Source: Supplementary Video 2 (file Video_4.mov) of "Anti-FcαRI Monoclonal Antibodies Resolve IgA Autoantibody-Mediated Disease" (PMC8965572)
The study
The authors build a mouse model of linear IgA bullous disease, a skin blistering disease, using human IgA against mouse collagen XVII (anti-mCOL17 hIgA), and test the role of the human IgA receptor FcαRI on neutrophils. Mice naturally lack this receptor.

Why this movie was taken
Blood vessels in ears of living, anaesthetised FcαRI/LysEGFP mice, whose neutrophils carry human FcαRI and EGFP (green), were filmed 48 h after ear injection. According to the text, the conditions are PBS, anti-mCOL17 hIgA, and anti-mCOL17 hIgA plus MIP8a, an antibody that blocks FcαRI. The file opens with PBS and ends with hIgA plus MIP8a, so clips appear to be joined one after another, each labelled at the bottom; the clock probably restarts for each clip. Widefield fluorescence, 10X lens; recordings were 2400 frames at 0.5 s (20 min). Clock at top left; scale bar 10 µm.

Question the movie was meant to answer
How do green neutrophils behave in and around ear blood vessels under each treatment, and does it differ between treatments?

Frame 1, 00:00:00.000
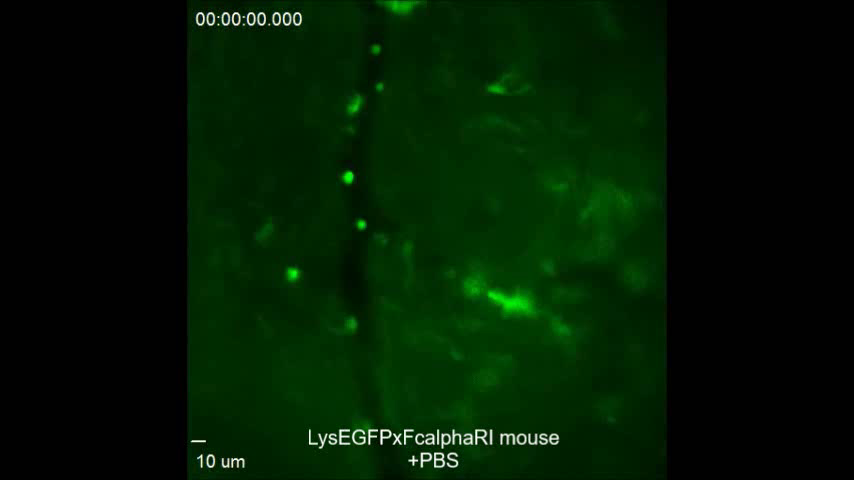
The system is the blood supply of living ear skin and the neutrophils it carries. A small vessel, probably a venule, crosses the field as a dark strip because blood carries no EGFP and absorbs light, while the surrounding dermis glows faintly. In inflamed skin generally, neutrophils roll on endothelial selectins, arrest through integrins, crawl, and cross the wall into the tissue. The experiment asks whether IgA bound to collagen XVII, which anchors the epidermis to the dermis, engages FcαRI on neutrophils and so drives their recruitment. In other work, FcαRI cross-linking makes neutrophils release LTB4, which attracts more neutrophils.

This clip is the PBS control, with no anti-collagen IgA, so it gives the baseline. Neutrophils are sparse: a handful of compact, rounded EGFP-bright cells lie within or along the vessel, and one similar cell sits outside it. Rounded shapes fit cells that are not migrating through tissue, but one frame cannot separate rolling from firm arrest. The bright, irregular cells in the dermis are probably resident macrophages, since the lysozyme promoter, if that is what drives EGFP here, is also active in them; some of this signal may be autofluorescence. There is no dense neutrophil infiltrate.

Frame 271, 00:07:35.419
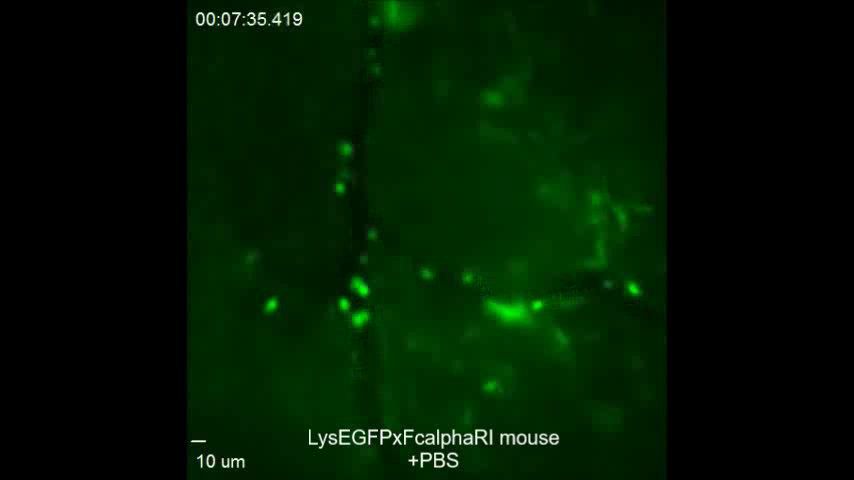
In the control ear, neutrophils keep passing through the vessels, and few settle. In the main vessel they roll mostly at about 1-8 µm/s, commonly near 4 µm/s, and only about one in seven stays within 2 µm of its place for 7 s. A cluster beside the wall near 3:48 has gone by 5:02, and another group now sits near the branch point. Rolling in unstimulated mouse ear venules has been measured at about 57 µm/s (PMC7700516), so these cells are slow rollers, held by selectins and perhaps partly activated integrins, which fits mild endothelial activation by injection or handling. Faster rollers would escape tracking here.

Brief arrest does occur: one neutrophil keeps its place on the wall for about 25 s from 0:33 before moving on, and another creeps along the wall from about 6:30.

Neutrophils also file along a side branch that joins this vessel and runs past the large, irregular dermal cell, which stays put, as a resident macrophage would.

The lone cell outside the vessel corrects my reading of roundness as lack of migration: it crawled roughly 20 µm, away from the vessel and mostly before 3:48, elongated, then nearly stalled. It was already outside at the start, and no neutrophil is clearly seen crossing the wall.

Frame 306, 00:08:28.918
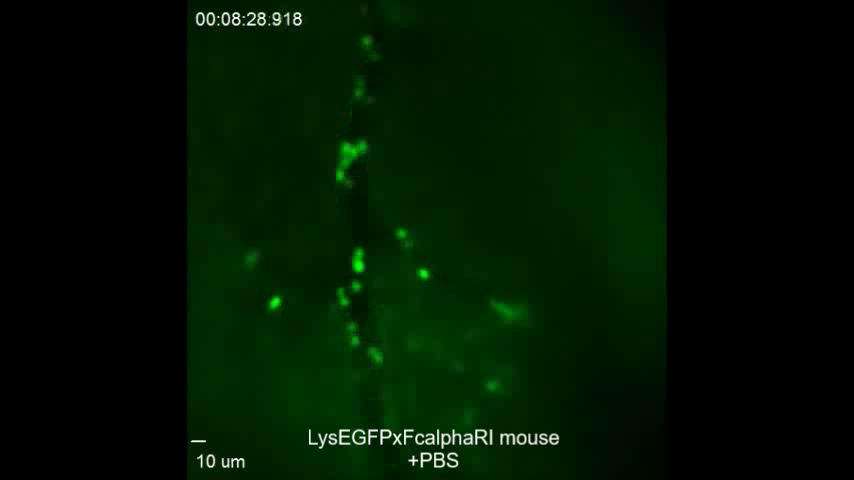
In the control ear, neutrophils are rolling along the side branch, draining into the main vessel, which supports the earlier reading of that vessel as a venule fed by a tributary. From about 8:02 one neutrophil can be followed from beside the large dermal cell toward the junction. It covers roughly 40 µm in 26 s at a fairly even 1.5 µm/s, far slower than flowing blood and faster than typical neutrophil crawling. This fits bonds that keep forming and breaking, probably with endothelial selectins. Near the junction, a cell holds the same spot from 8:02 to 8:28, so it has probably paused or briefly arrested.

More neutrophils now line the main vessel, including a clump at its wall. Most change place every few seconds, so this looks largely like a passing wave, though refocusing may add to the count; it probably also explains the fading dermal cells. One neutrophil on the wall upstream of the junction probably differs: it has stayed there since about 6:30, creeping at roughly 10 µm/min, a crawling speed that suggests integrin adhesion. Control endothelium can therefore hold an occasional cell for minutes. The extravascular neutrophil barely moves, and no crossing is evident.

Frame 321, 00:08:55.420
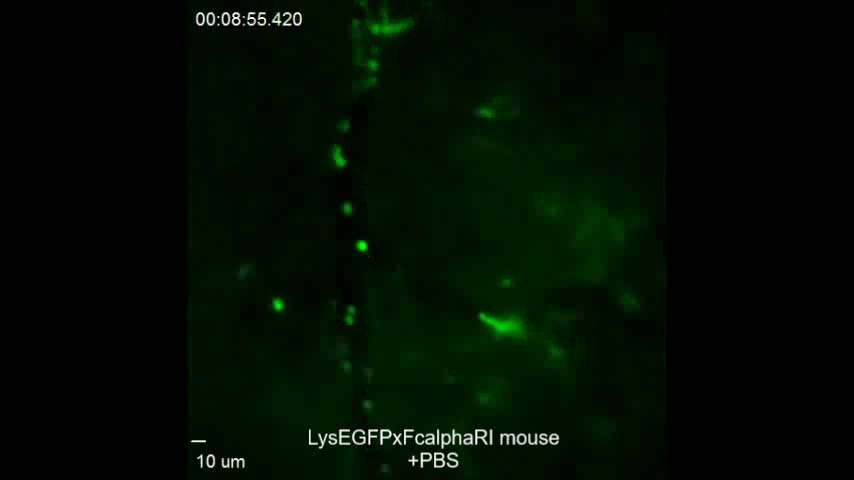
In the control ear, the neutrophil followed along the side branch probably completes its trip. It keeps moving toward the junction at about 1-2 µm/s, reaches it by 8:48, and a matching cell lies inside the main vessel at 8:55. Continued rolling, with short-lived bonds to the endothelium, explains this steady progress better than firm integrin-held arrest. The neutrophil that seemed stuck near the junction has left its spot by 8:35, so it had only paused.

In the main vessel, the clump loosens into separate cells and the lower stretch thins out, which supports a passing wave. One wall site stays occupied, by either a held cell or successive arrivals.

The extravascular neutrophil may not be stalled after all: against its drifting neighbours it shifts roughly 10 µm toward the vessel, then rounds up. That suggests renewed crawling, though uneven tissue motion could contribute. The large dermal cell brightens again, so its fading was a focus effect. No wall crossing is visible.

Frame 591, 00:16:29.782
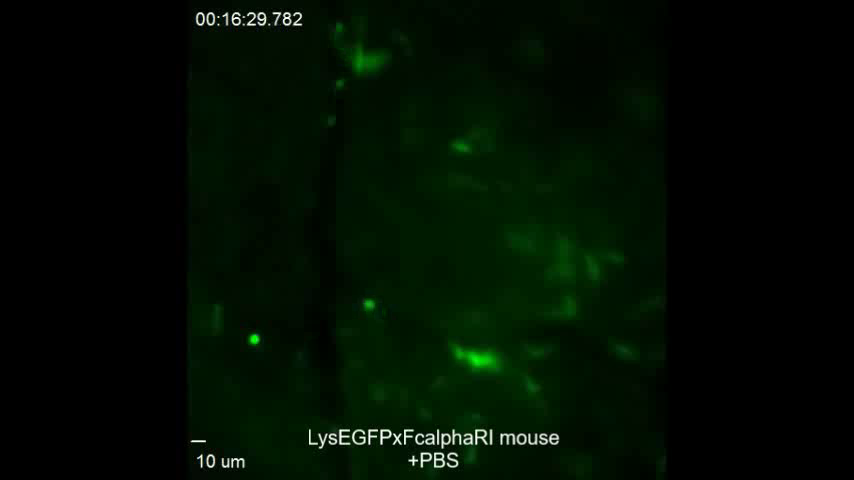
In the control ear, the vessel wall does not long retain the neutrophils it catches. Groups come and go along different stretches of the main vessel: several cells near the junction at 10:08, others upstream or downstream of it later, and by 16:29 most of the vessel is empty while the dermal cells remain in view. Loss of focus therefore does not explain the clearing. Selectin bonds probably slow these cells, but without enough activating signal from the tissue to hold them by integrins.

The wall site that looked continuously occupied is empty by 12:42. Neutrophils linger there again for about half a minute before 15:09, then leave, so successive short stops fit better than one lasting hold. The side branch keeps delivering neutrophils, often in ones to threes but as a file of about six near 12:02.

The extravascular neutrophil stays rounded and shifts only with the surrounding tissue, so it is not crawling now; its earlier apparent advance toward the vessel led nowhere. No new neutrophil clearly appears in the dermis, so there is no sign of net recruitment.

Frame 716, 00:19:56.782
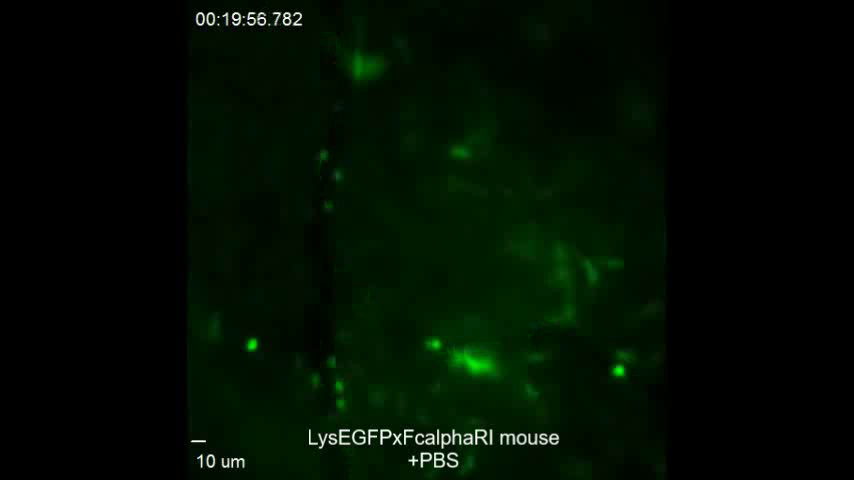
The control ear ends its roughly 20-minute recording with neutrophils still travelling along the vessel walls and none accumulating. The main vessel fills with scattered cells by 17:36 and 18:10, nearly empties by 18:43, then holds two loose groups at 19:56, so another wave has come and gone; fewer cells are in view at once than in the first minutes, although the image is also dimmer. The side branch still supplies part of this traffic. A neutrophil sits where it joins the main vessel at 18:10 and again at 19:23, with the spot empty between, which points to successive arrivals; a close pair now enters view beside the large dermal cell.

One bright, rounded neutrophil appears far from the main vessel after 19:23. It lies beyond the dermal cell on what looks like the upstream part of the same side branch, a dark channel that neutrophils also used around 6:50 to 7:35. It is therefore probably still in the blood stream, next in line to drain into the main vessel, rather than a cell that has emigrated.

The original extravascular neutrophil changes outline slightly but moves mainly with the tissue. Without anti-COL17 IgA, the endothelium captures neutrophils briefly, and no wall crossing is visible.

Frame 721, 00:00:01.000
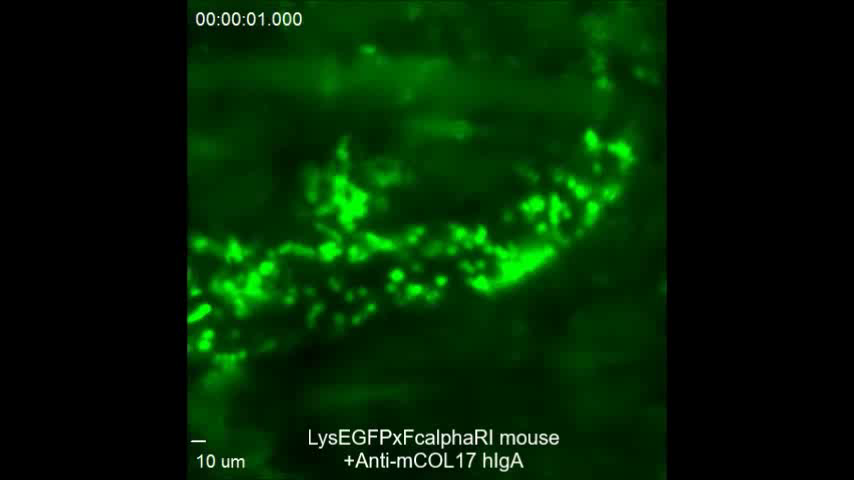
This is a different ear, 48 h after anti-mCOL17 IgA, and its neutrophils are massed along a vessel instead of passing through in small waves. Dozens of EGFP-bright cells line a broad, curving vessel, probably a larger venule. Many hug its two edges, leaving a darker lumen between, and a crowded mass about 60 µm long fills part of the outer wall at the bend. A dense cluster also lies beyond the opposite edge: these may be neutrophils that have already left the blood, or cells inside a joining branch.

Probably, IgA bound to collagen XVII has engaged FcαRI on early-arriving neutrophils, whose LTB4 and cytokines activate more neutrophils and the endothelium, favouring integrin-held arrest over brief rolling. One frame cannot show who is arrested, rolling or crossing. The vessel is also wider than the control's, so cell counts are not directly comparable, though the crowding along its walls is striking.

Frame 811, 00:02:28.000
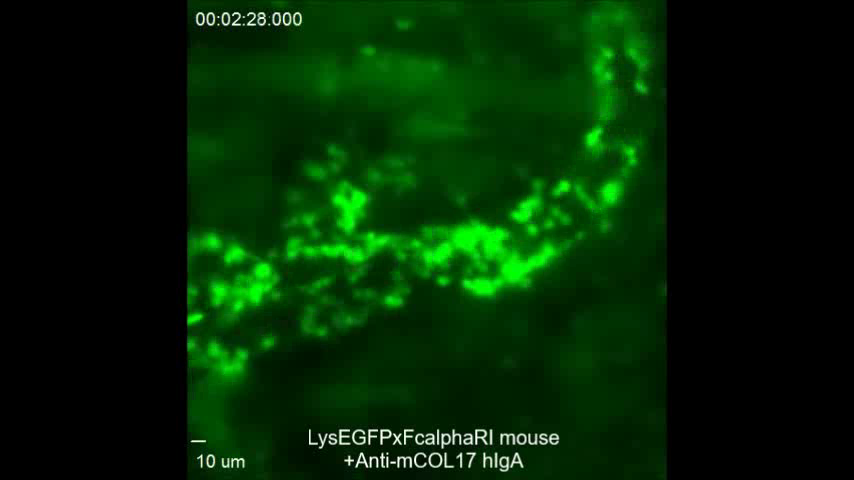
Under anti-COL17 IgA, neutrophils hold on to the vessel wall and keep accumulating there, which the control vessel never sustained. The mass on the outer wall of the bend stays in place throughout, so many of its cells are probably arrested by integrins. Opposite it, a few separate cells become a merging clump by about 1:14 to 1:41, then a dense patch about 40 µm across that narrows the clear gap between the walls. Passing neutrophils are probably being caught by the activated endothelium and by cells already attached; neutrophils elsewhere bind one another through selectin-PSGL-1 contacts, and LTB4 could reinforce this.

Adhesion is not confined to the mass. Between the bend and the far end of the vessel, nearly 60% of cells stay within 2 µm of their place over 7 s, against about one in seven in the control, and their typical shift is only about 1 µm. Most are therefore arrested or crawling; the rearrangements seen over longer gaps are mainly the sum of such slow moves, with a minority moving faster.

The dense core beyond the inner edge barely moves, while dimmer cells around it shift. That argues against freely flowing cells, but does not distinguish tissue neutrophils from cells arrested in a branch. No wall crossing can be followed.

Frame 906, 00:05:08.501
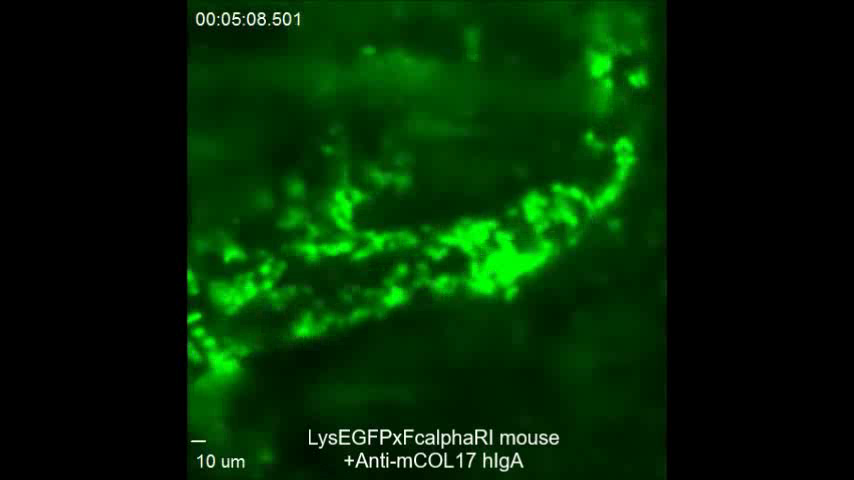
Under anti-COL17 IgA, neutrophils stay concentrated at the bend, but the aggregates are being rebuilt. The outer-wall mass begins as a crescent, thickens inward between about 3:48 and 4:15, and becomes a compact mound reaching well across the vessel. It meets the opposing patch by 5:08. Integrin-held cells probably anchor it while newcomers stick to them and attached cells crawl inward; about 60% of cells at the bend stay within 2 µm over 7 s, so crawling accounts for much of the change. LTB4 could supply the attraction. In projection, some apparent bridging cells may lie on the near or far wall, so this does not prove blockage.

The opposing patch opens into a ring by 2:55, flattens along its wall, then regroups. I read its growth too simply as accumulation: many of its cells were evidently still mobile, though slowly. Short bridges also come and go, while neutrophils line the outer wall more continuously on both sides of the bend.

From about 3:20 a knob one cell wide bulges from the outer face of the bend, under the mass, and stays there to 5:08. It could be a neutrophil pushing through or lodged in the wall, or entering a small branch. The dense core beyond the inner edge persists, though narrower.

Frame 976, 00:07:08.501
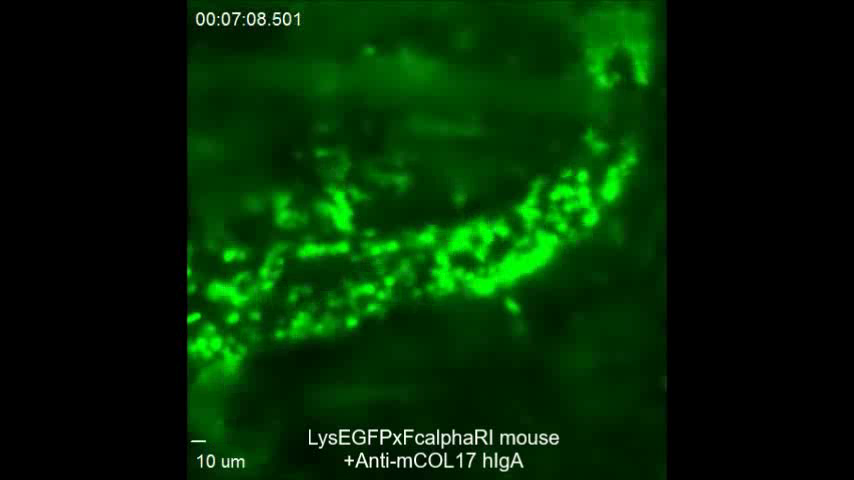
Under anti-COL17 IgA, a neutrophil is probably leaving the vessel. The knob on the outer face of the bend, in place for nearly two minutes before 5:08, now lengthens outward: it protrudes by 5:28, and by 6:28 a dark gap separates it from the wall mass. Its bright body advances roughly 9 µm in about 100 s, some 5 µm/min. A long pause at the wall followed by slow detachment as an elongated cell is what diapedesis would look like. A faint streak continues ahead of it, so it could instead be creeping into a narrow side branch; the wall itself is not labelled.

The mound that reached across the lumen did not last: by about 6:08 it has flattened into a crescent some 60 µm long along the outer wall. That argues against a stable plug and suggests firm integrin-held adhesion at the wall, with looser cells above it. The opposing patch breaks into chains and rings, and separate rounded cells spread over the stretch downstream or upstream of the bend, so many neutrophils remain mobile. The dense core beyond the inner edge persists.

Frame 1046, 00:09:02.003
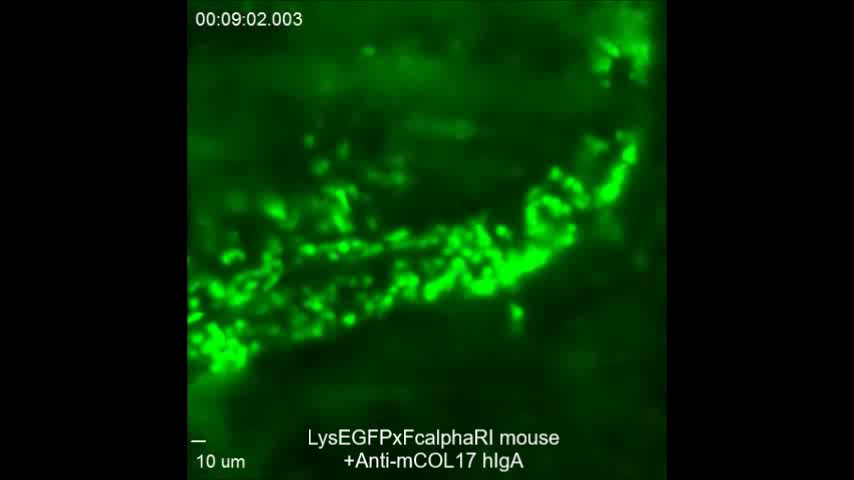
Under anti-COL17 IgA, neutrophils keep holding the outer wall of the bend, and adhesion now builds at other sites too. The crescent swells inward by 7:48, meets the arch of cells opposite, then flattens again by 9:02. This repeats the earlier mound and fits an integrin-held layer that mobile neutrophils join and leave. From about 8:02, cells line the outer wall on one side of the bend more densely; by 9:02 a strip roughly 40 µm long has formed on the other, and a clump has grown at the vessel's far end. Activated endothelium is probably capturing cells along much of the vessel, perhaps helped by LTB4; about 70% of the cells in the stretch toward that far end now keep their place over 7 s.

The cell outside the bend creeps about 5 µm farther, still along the faint streak, so tissue crawling and entry into a small branch both remain possible.

The dense core beyond the inner edge loses roughly a fifth of its bright area after 8:28, while separate rounded cells sit farther from the vessel. Most of its neutrophils still hold their places, so it is thinning rather than dispersing, and refocusing may contribute.

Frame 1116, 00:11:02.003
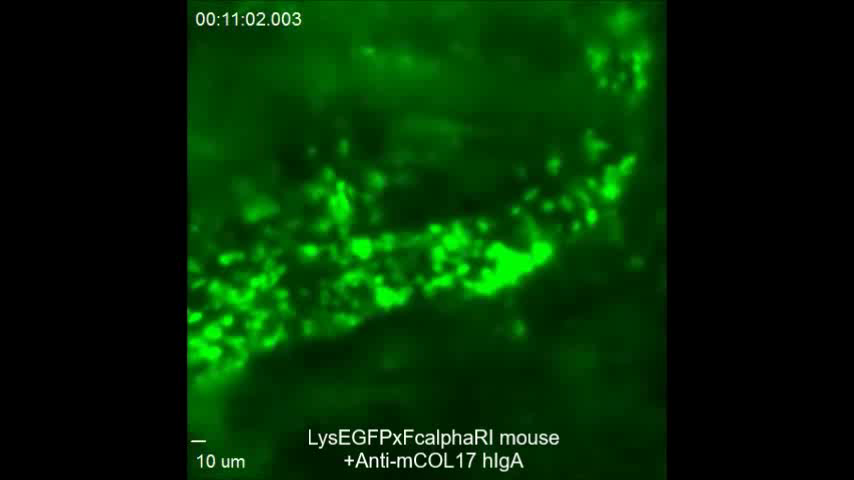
Under anti-COL17 IgA, neutrophils stay anchored at the outer wall of the bend while looser groups around them turn over. Cells span from this mass toward the opposite wall around 9:22 to 9:42, then separate, and the mass thickens again by 11:02. The neighbouring ring disperses into single cells by about 10:02, and the strip farther along shortens, so those neutrophils were held only weakly. Between 10:42 and 11:02 two new clumps, each roughly 15-20 µm across, form on opposite walls. Their cells were mostly already lined up beside these sites, so each had to close up by only a few micrometres in about 20 s, at or slightly above crawling speed. Attached neighbours drawing together, perhaps through selectin-PSGL-1 contacts or LTB4, explain this at least as well as new arrivals.

The neutrophil outside the bend moves about 10 µm farther away, at roughly 5 µm/min, and dims, so it is probably crawling deeper, in tissue or along a tiny branch; its exit was not resolved.

In the core beyond the inner edge, neutrophils line up as a column meeting the vessel, which favours a joining branch.

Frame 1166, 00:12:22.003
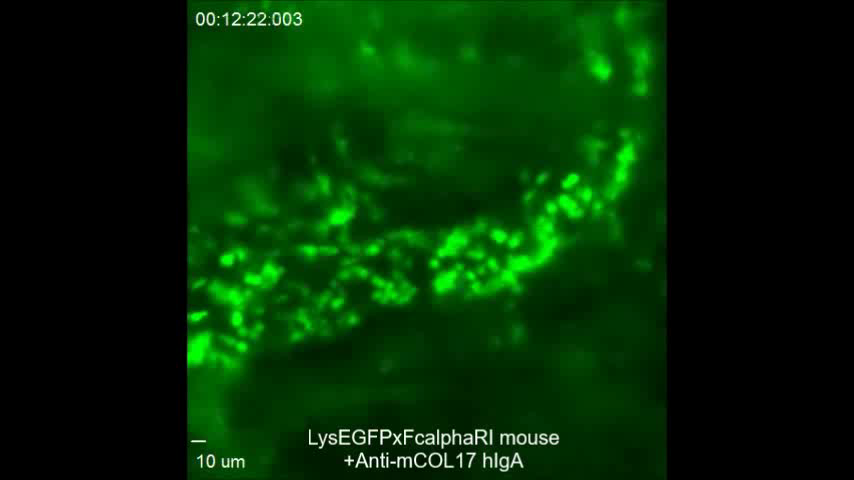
Under anti-COL17 IgA, the outer-wall neutrophil mass at the bend is loosening again, but a core layer stays attached. Between 11:02 and 12:22 the compact mass thins to a narrow band that still follows the wall and now curves farther around the bend. Separate rounded cells fill the space up to the opposite wall, so the band probably holds integrin-arrested neutrophils while those above it roll, crawl or cling to one another.

Retention is also local: a compact clump takes shape on the outer wall by 11:42 and keeps its place to 12:22, and farther round the bend a clump draws out into a strip about 35 µm long. In contrast, the two clumps that formed just before 11:02 loosen into small cells, which supports weak cell-to-cell contacts there.

The column in the probable joining branch shrinks to a small cluster by 12:22. The neutrophil outside the bend has stopped advancing and stays dim, so its crawling was intermittent. No wall crossing is resolved.

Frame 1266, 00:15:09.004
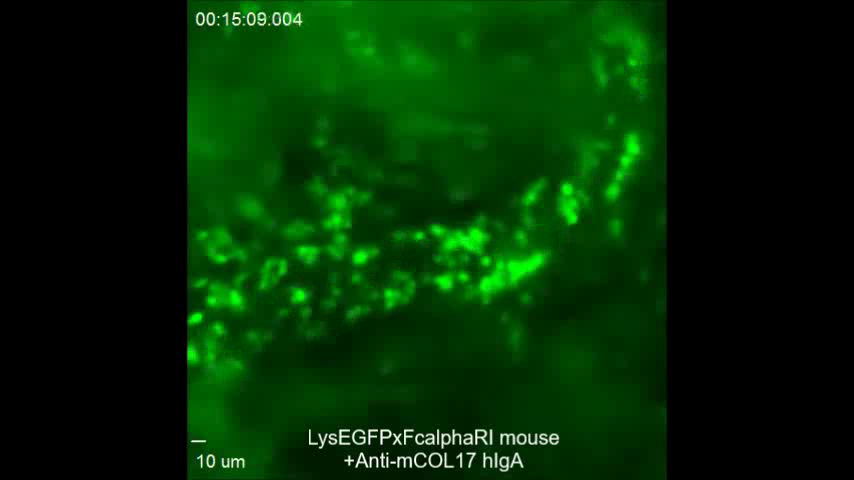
Under anti-COL17 IgA, a core of neutrophils stays attached to the outer wall of the bend while the layer above it comes and goes. By 12:55 to 13:22 the loose cells between the walls have thinned, leaving neutrophils lining both walls with a clearer lumen between. They regroup as a ring by 14:15, bridge to the outer-wall mass by 14:42, then partly separate. Throughout, a stretch about 55 µm long stays held, probably by integrins, although its extension farther around the bend is lost by 13:49. The strip farther around thins, then refills, so that site keeps recapturing cells.

Some attachments fail quickly: at the vessel's far end, several bright cells of a dense clump go within seconds of 14:42, faster than crawling would readily explain, so detachment into flow is likely. Neighbours only a few cell widths away keep their places, which shows how local adhesion strength is.

Neutrophils form a column meeting the vessel again by 15:09, further favouring a joining branch. The cell outside the bend remains nearly stationary. A second dim body now lies between it and the wall on the same line, perhaps another neutrophil using that exit, though no wall crossing is resolved.

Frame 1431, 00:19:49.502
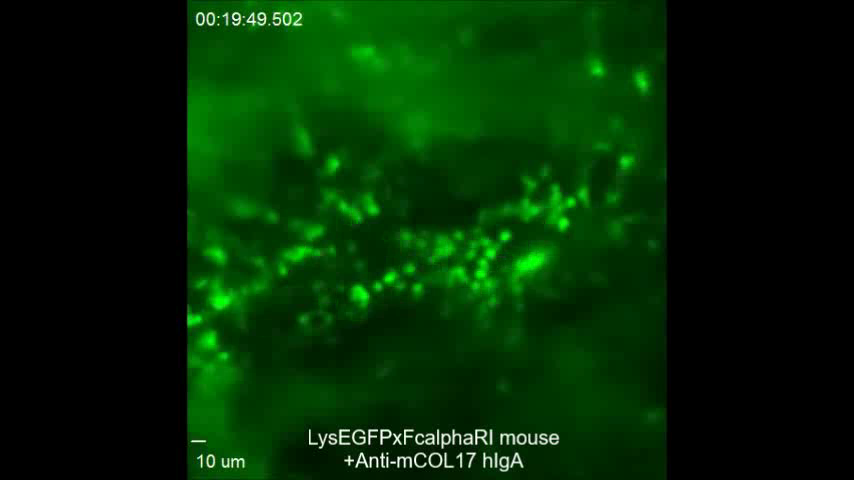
Under anti-COL17 IgA, the neutrophil layer held at the outer wall of the bend erodes, so even the strongest adhesion here is reversible. The mass is broad at 15:56 and still large through 17:29. By 18:56 it is a slim band beside a ring of looser cells, and by 19:49 a remnant about 30 µm long. I treated its roughly 55 µm core as lastingly held, but many of those neutrophils were attached only for minutes. Integrin bonds probably release as cells crawl off or flow strips them away.

Other sites weaken too. The strip farther around the bend refills at 17:29 and is then reduced to a few cells, and the clump in the probable joining branch, dense until 17:29, loosens. Yet many separate, rounded neutrophils remain in the vessel, including a new chain along the inner wall. Aggregates are dissolving, but the vessel has not cleared as the control's did.

The dim cell outside the bend stays near its place, and no wall crossing is resolved.

